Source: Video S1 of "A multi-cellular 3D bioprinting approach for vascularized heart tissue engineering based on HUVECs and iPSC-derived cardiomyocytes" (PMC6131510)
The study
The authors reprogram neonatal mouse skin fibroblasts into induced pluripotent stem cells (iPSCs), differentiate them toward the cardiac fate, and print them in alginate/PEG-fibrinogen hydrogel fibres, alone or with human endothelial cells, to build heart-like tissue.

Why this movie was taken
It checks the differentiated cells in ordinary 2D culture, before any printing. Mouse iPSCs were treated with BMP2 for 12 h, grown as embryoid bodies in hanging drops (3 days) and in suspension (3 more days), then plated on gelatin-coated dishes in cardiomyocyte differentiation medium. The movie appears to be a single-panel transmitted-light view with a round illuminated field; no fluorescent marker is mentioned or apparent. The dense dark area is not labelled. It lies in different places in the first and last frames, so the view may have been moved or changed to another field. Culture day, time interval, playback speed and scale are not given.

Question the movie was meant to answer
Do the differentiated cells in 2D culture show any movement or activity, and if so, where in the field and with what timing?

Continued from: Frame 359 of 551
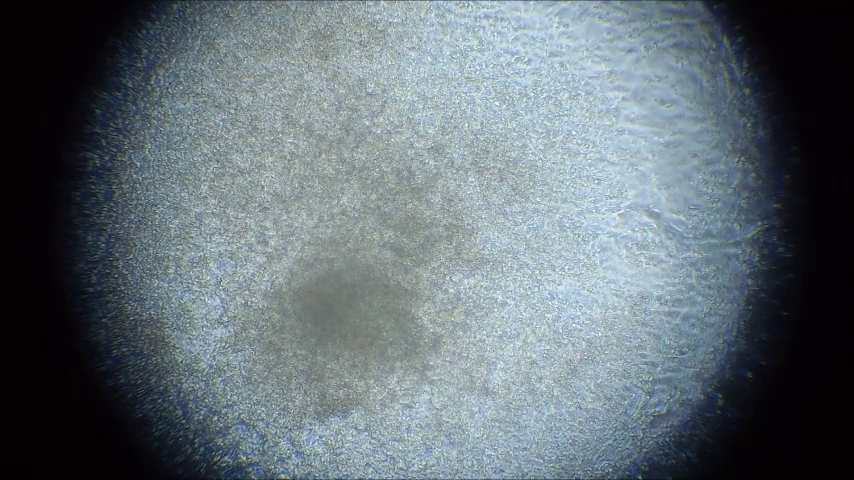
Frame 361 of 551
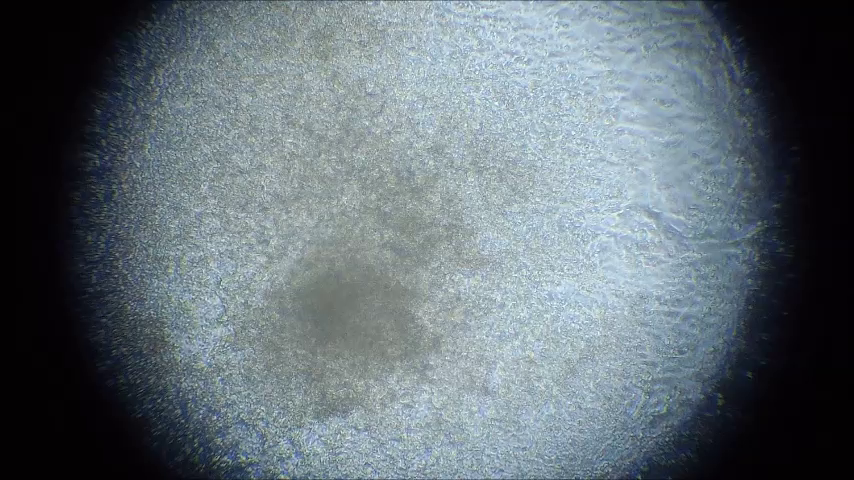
These frames catch a contraction while it is spreading. The tissue between the core and the separate patch had begun to shorten just before, and now the sheet on the flank side of the core is drawn toward the core, with the core's far margin starting to follow. The share of the field that is displaced roughly doubles across the two steps.

This is the rising phase of the beat: the wave of excitation has reached the flank side, and calcium is presumably rising in the newly recruited cardiomyocytes as actin and myosin engage. The granular sheet's change of texture is largely this local displacement, perhaps sharpened by a refresh of the video encoding. The more distant sheet still holds its place, so it is not a shift of the whole dish.

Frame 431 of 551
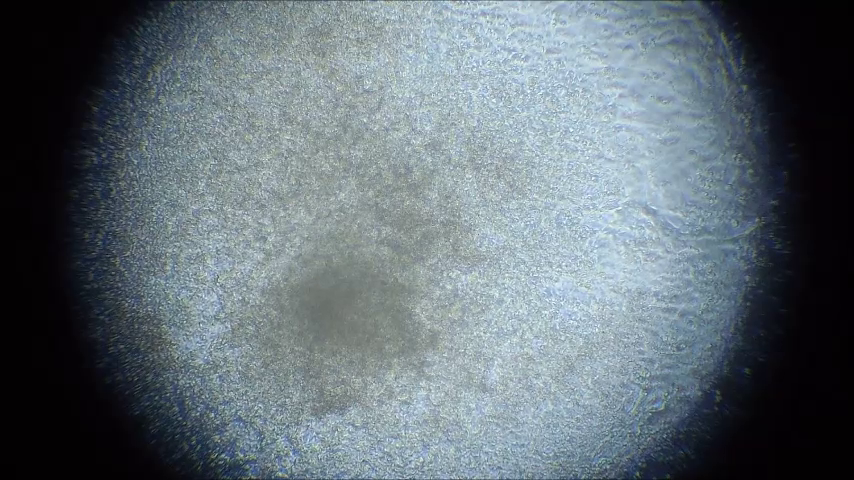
The beat in progress finishes, and three more follow, starting near frames 380, 402 and 425. The last is still reaching the tail and ridged flank as the interval closes. The order is unchanged: near side and patch-side tissue, then the flank-side sheet, then the core's margin toward the tail, then the tail end and ridges. A small drift of the view between the second and third beats moves core and sheet together and does not disturb the rhythm.

The paler patches in the granular sheet and the cell borders farther along the flank return to the same places after every contraction. Strong adhesion to the gelatin probably provides this elastic recoil, while the repeated tug at the ridges shows that the flank is loaded about once every 22 frames. If cardiomyocytes there fire late because the wave has farther to travel, the delay should stay constant, as it does here. Independent clusters with their own pacemakers would be expected to slip in and out of step.

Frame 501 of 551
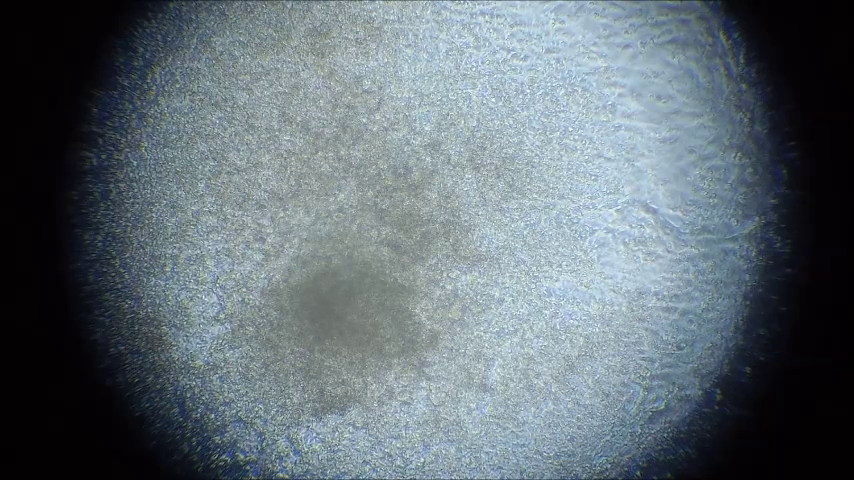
The outgrowth goes on beating at the same pace, with contractions starting near frames 447, 470 and 492; the last is relaxing as the interval ends. The tissue by the separate patch leads every time. The flank-side sheet follows about 2 frames later, the core's margin toward the tail about 3–4, and the tail end and ridged flank about 5. A slight tilt or shift of the view during the first beat leaves the order readable.

No drift in the rate or in the delays between regions is evident, so the clusters remain locked to one rhythm. In known cardiomyocytes such locking needs current to pass through gap junctions, directly or through short stretches of coupled non-muscle cells, though mechanical coupling through the sheet may contribute. The ridges keep their shape between beats, so they are stable borders or folds that are pulled repeatedly, not a contraction wave themselves.

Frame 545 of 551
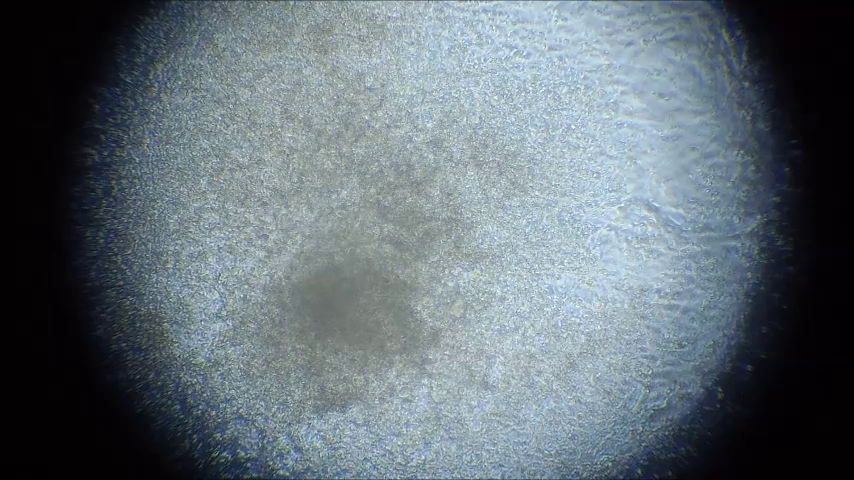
The outgrowth beats twice more, starting near frames 516 and 539, with the same regional order. On the side of the core away from the ridged flank, the paler patch of granular cells again moves first. The flank-side sheet and the core's margin toward the tail follow, then the tissue near the end of the tail. Small shifts of the view now overlap the beats, moving core, sheet and lit rim the same way, but they do not draw cells toward a focus.

Since frame 246 this view has shown 14 beats, 22–23 frames apart with hardly any variation. If playback is near real time at 30 frames per second, this is about 80 beats a minute. The rhythm is therefore not a brief response to handling of the dish: it persists through some ten seconds in which the dish is left almost undisturbed. This field demonstrates spontaneous contractile function. It cannot show calcium or voltage directly, and without a marker the share of cardiomyocytes among these cells remains unknown.

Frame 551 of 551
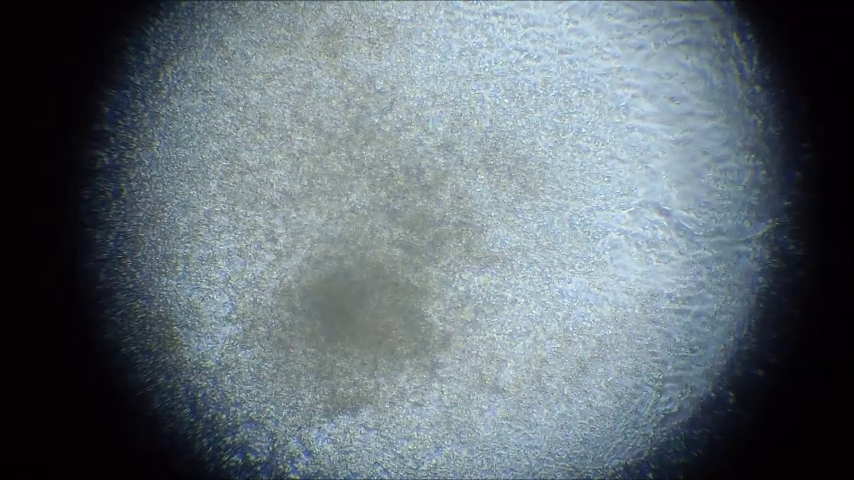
The recording ends while the outgrowth is between beats. The core, its lower fringe, the granular tail and the flank's ridged junction all shift the same way while keeping their spacing. The rim of the lit field shifts with them, so the camera probably moved relative to the eyepiece. The last contraction began near frame 539, and at 22–23 frames per beat the next is not yet due, so the absence of a new pull is expected. Any remaining relaxation is lost in the blur.

Across the movie, then, two kinds of movement can be told apart. The large ones are of the dish or view. The small ones, about 1% of a core's width, are beats that recur every 22–23 frames, spread from the first core's outgrowth across the bridge and around the second core, and return to rest. The BMP2-treated culture therefore contains connected, spontaneously active contractile cells, almost certainly cardiomyocytes. Their number and maturity would still need markers such as troponin, and calcium imaging would show whether the wave is electrical.

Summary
The culture is probably two plated embryoid bodies, or two lobes of one, whose cells have spread and merged on gelatin. Thick cores block transmitted light and grade through crowded granular tissue into flatter, elongated cells. In known cardiomyocytes, spontaneous depolarization admits calcium, actin and myosin shorten the cell, and gap junctions spread the beat, so a working cluster repeatedly draws its neighbours in and releases them.

That cycle is present throughout. The sheet beside the first core contracts near frames 20, 42 and 65. After the dish moves at frames 81–87, a beat crosses the tissue bridge toward the second core (88–94). The second core's outgrowth beats near frames 112 and 131, in the short rest at 158–163, near 179, 201 and 223, and then 14 times from 246 to 539. Local pulls are small, about 1% of a core's width, and last 4–5 frames at half height. The tissue returns to rest each time. Dish movements at 81–87, 104–109, 140–146, 155–158, 168–172 and 232–240 are separate: everything travels together and does not return. Real-time intervals are unknown.

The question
Yes: the differentiated cells beat. The movement involves roughly 15–30% of the visible tissue, in the granular sheet around the cores and not over the whole field. Beside the second core, the near side and the paler tissue by the separate patch move first. The flank-side sheet follows after about 2 frames, the core's far margin after 3–4, and the tail end and ridged flank after 5–6. Beats recur every 22–23 frames with little variation, about 80 a minute at 30 frames per second, within the range reported for mouse iPSC cardiomyocytes (PMC7169008).

Spontaneous, rhythmic and travelling twitches are strong evidence for coupled cardiomyocytes. Their identity is still inferred, since nothing is labelled. The opaque core interiors cannot be judged, and beats due near frames 85 and 157 began in motion blur.

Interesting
1. The beat travels from the first outgrowth across the bridge to the second (frames 88–94), and the near side of the second core always leads. One pacemaker, probably near the first core's thin side or beyond the field, may drive both masses. The order is clear; the pacemaker's site is a guess. Calcium imaging of both cores, before and after cutting the bridge or blocking gap junctions, with connexin-43 staining, would test it.

2. Cells converge on several separate foci around the second core, on the ridged flank and beside the tail, with stretched tissue between them (frames 246–539). These may be cardiomyocyte islands linked through less contractile cells. The foci and fixed delays are clear; the coupling route is not. Non-muscle cells can carry current electrically, and cardiomyocytes on elastic substrates can also synchronize mechanically (PMC9541716). Voltage imaging with and without blebbistatin would separate these.

3. Curved ridges meet at a junction on the flank, are tugged late in each beat and keep their shape between beats (frames 158–545). They could be folds or cell borders loaded by a late-firing cluster, or stiff non-muscle tissue pulled by its neighbours. Their persistence and tugging are clear; the cells are unknown. Troponin T, actin and vimentin staining with traction measurement would distinguish these.

